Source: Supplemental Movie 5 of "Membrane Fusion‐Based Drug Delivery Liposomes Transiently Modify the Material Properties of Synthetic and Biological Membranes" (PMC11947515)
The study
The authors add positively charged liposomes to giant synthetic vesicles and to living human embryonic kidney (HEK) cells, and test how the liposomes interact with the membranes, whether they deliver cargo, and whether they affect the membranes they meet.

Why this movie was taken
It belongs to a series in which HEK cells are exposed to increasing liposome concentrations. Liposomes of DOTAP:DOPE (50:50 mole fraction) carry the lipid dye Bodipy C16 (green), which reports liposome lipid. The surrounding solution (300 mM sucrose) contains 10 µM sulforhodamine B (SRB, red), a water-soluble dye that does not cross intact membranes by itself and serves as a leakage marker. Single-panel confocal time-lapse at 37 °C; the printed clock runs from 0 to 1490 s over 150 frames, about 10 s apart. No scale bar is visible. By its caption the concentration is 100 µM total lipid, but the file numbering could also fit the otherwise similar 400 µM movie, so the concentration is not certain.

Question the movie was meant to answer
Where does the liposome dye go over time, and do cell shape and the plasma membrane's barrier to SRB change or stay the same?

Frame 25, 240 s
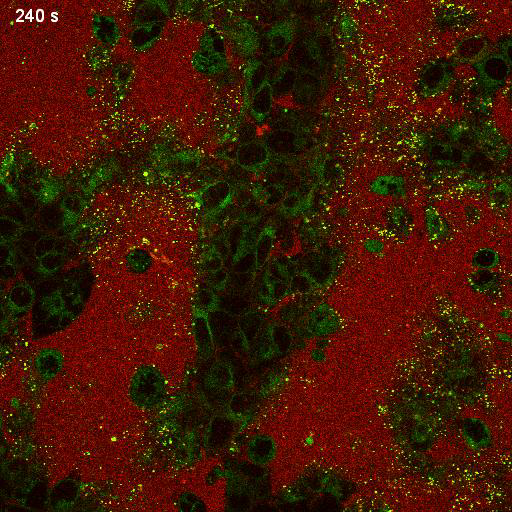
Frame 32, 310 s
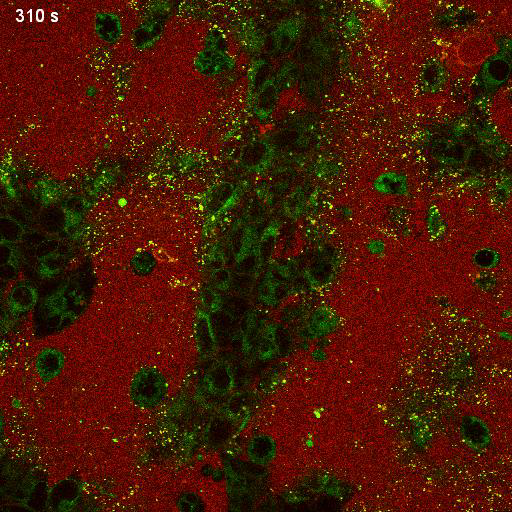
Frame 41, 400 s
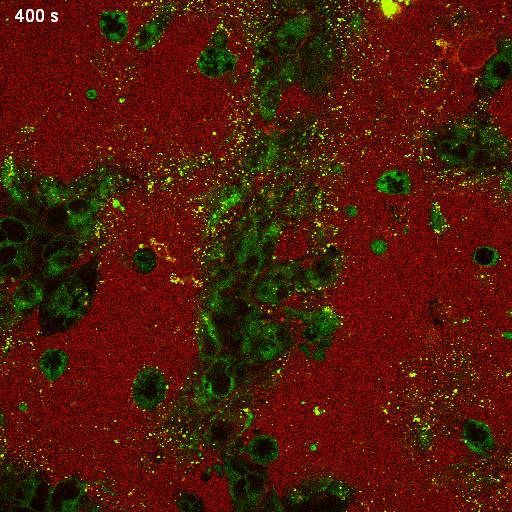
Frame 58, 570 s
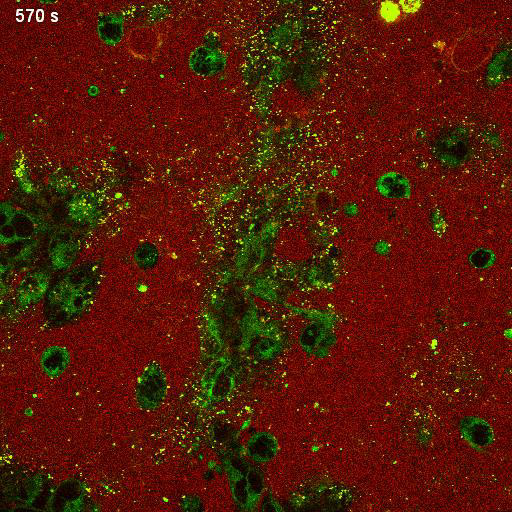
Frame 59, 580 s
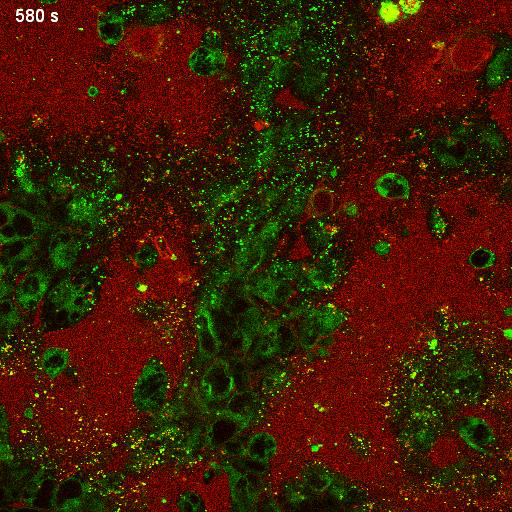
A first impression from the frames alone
A cell that admits SRB loses most of its diffuse Bodipy lipid signal within 10-30 s. Seen: in each abrupt failure SRB fills the cell and the diffuse cytoplasmic Bodipy falls steeply, while sealed neighbours keep theirs. Established: a dye anchored in internal membranes should not wash out within seconds, whereas a loosely held fatty-acid-like dye might. Bodipy emission also overlaps SRB absorption, so energy transfer is possible. Inference: either much of the 'delivered lipid' signal is an extractable pool rather than fused bilayer lipid, or SRB quenches Bodipy at the membranes where it concentrates. The first option would change how lipid-dye transfer is read as fusion.

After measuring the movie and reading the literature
Three leaking cells dim; leaking alone is insufficient
In one movie, three cells that suddenly leak lose roughly 40-65% of their green lipid-dye signal within 10-30 seconds, but at least one cell in another movie leaks slowly without dimming, and why the three dim (swelling, break-up or dye loss) has not been tested.

Human kidney cells exposed to cationic liposomes take up a green fatty-acid dye into internal membranes. Some then leak, and the red marker SRB floods in. The first reader saw green collapse at that moment and proposed either washout of a loose dye pool or quenching by SRB. The tests that would decide between causes (z-stack, volume marker, lifetime, bleaching, liposome removal) cannot be run on these files.

Seen: all three named cells dim. Cell 1 goes from 48 to 20 in three frames while a sealed neighbour stays at 44-53. Cell 2's above-threshold green halves in two frames, and cell 3's ring falls from 110 to 68. The only focus jump is elsewhere, at frame 59.

Seen: it is not universal. Of seven SRB-filled cells measured, three lose green abruptly. A Movie 6 cell loses about a third of its brightest signal over a minute, partly recovering in summed green. A Movie 7 cell fills slowly and keeps its green. Two further cells here hold or gain green after leaking, but their leak moments are obscured by focus; both also show earlier falls in the fixed region (83 to 30, and 93 to 65) that I cannot assign. Several Movie 7 cells already leaked at frame 1 are faint, which counts against general retention.

Quenching is unlikely as the main cause but not excluded. Cell 3 holds full SRB for one frame with green unchanged, 111 against 110; that is one of three cells. In cell 2 both changes fall in one frame, so order is unknown.

Inferred: swelling or break-up explains most of the loss (about 50%). The green nuclear rim grows from about 12 to 19 pixels in cell 1 and from 8.5 to about 17 in cell 2, enough to dilute the rim by the measured amount or more. Against this, cell 1's patch begins to fall a frame before clear expansion, and cell 3 was not seen to swell; it dims as its outline breaks up. Related nuclear swelling and ER fragmentation around lysis are known.

Washout remains possible (about 25%): the dye is a free fatty acid, and loss lags SRB in cell 3. Outside liposomes could refill cells that appear to retain dye.

The source text and Figure 5 report leakage, SRB binding and dextran retention, but I found no Bodipy measurement at leakage; supplementary images could not be viewed. The result is a real, selective dimming of untested cause in three cells.

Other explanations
1. Washout of a loosely held dye pool, about 25% as a major contributor; untested. For: the dye is BODIPY FL C16, a free fatty acid; loss lags SRB by one frame in cell 3; Movie 6 top-20% green falls 224, 200, 189, 186, 174, 156, 150 over frames 113-119. Many long-leaked Movie 7 cells look faint. Against: the Movie 7 cell keeps green (disc mean 74 at frame 1, 83-95 at frames 16-50 except 83 at 36, 72 at 65-75) as nuclear R rises 22 -> 88, though fixed areas include liposome dots and the cell changes shape. In Movie 6 above-threshold green falls 130.8k -> 85.0k by frame 120 but is 99.8k at frame 130, so the loss is partly reversed. Outside liposomes can resupply dye, so retention is not a clean test.
2. Cell or organelles leaving the focal plane without swelling, about 15%. For: single plane; cell 4 shows green falling to 30 and returning to 71 on refocus. Against: loss follows SRB entry within 1-3 frames; neighbours steady.
3. SRB quenching by energy transfer, about 8% as the main cause. For: spectral overlap (established); SRB enriched on membranes (cell 4 ring R 137-171, core about 90); in cell 2, and in the first Movie 6 step, green falls in the same frame as SRB entry. Against: 1 of 3 named cells (cell 3) shows full SRB for one frame with G unchanged; Movie 7 cell does not dim; cell 4 is bright in both channels. A lifetime test is missing.
4. Bleaching, display scaling, splice: excluded for these events.

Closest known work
Nearest opened: PMC12807876 (selected passages): osmotic stress and lysis give nuclear swelling, envelope smoothening and ER surface loss or fragmentation, with lysis marked by dye entry. Same pattern of organelle change; different trigger and genetically encoded probes. Left as new: only the timing of a liposome-derived fatty-acid dye signal at leakage in three cells.
PMC11947515 (source, opened): same cells and dyes; reports SRB entry, SRB binding and dextran retention, no Bodipy kinetics at leak.
Not opened, abstract openings only: PMC7402323 and PMC11936020 (dyes can separate from liposomes); PMC12415625 (many membrane probes lose signal or fail to stay localised in fixed or permeabilised cells), closest to the washout reading.

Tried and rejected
Fixed-patch intensity alone misleads for cell 2; replaced by rim tracking and above-threshold sums. Background-subtracted box sums drifted with rising background and an entering neighbour. Automatic search in other movies: Movie 7 hits raised green with red and were not confirmed as leaking cells (probably liposome clumps), Movie 6 hits at frames 12 and 96 were not checked by eye, and liposome-free Movie 4 gave one hit, so it cannot be used for counting. First cell 3 ring was misplaced; corrected in a check. Movie 2 as a headgroup-label control gave no usable leak. Tests that could not be run: z-stack, volume marker, lifetime, SRB bleaching, liposome removal.

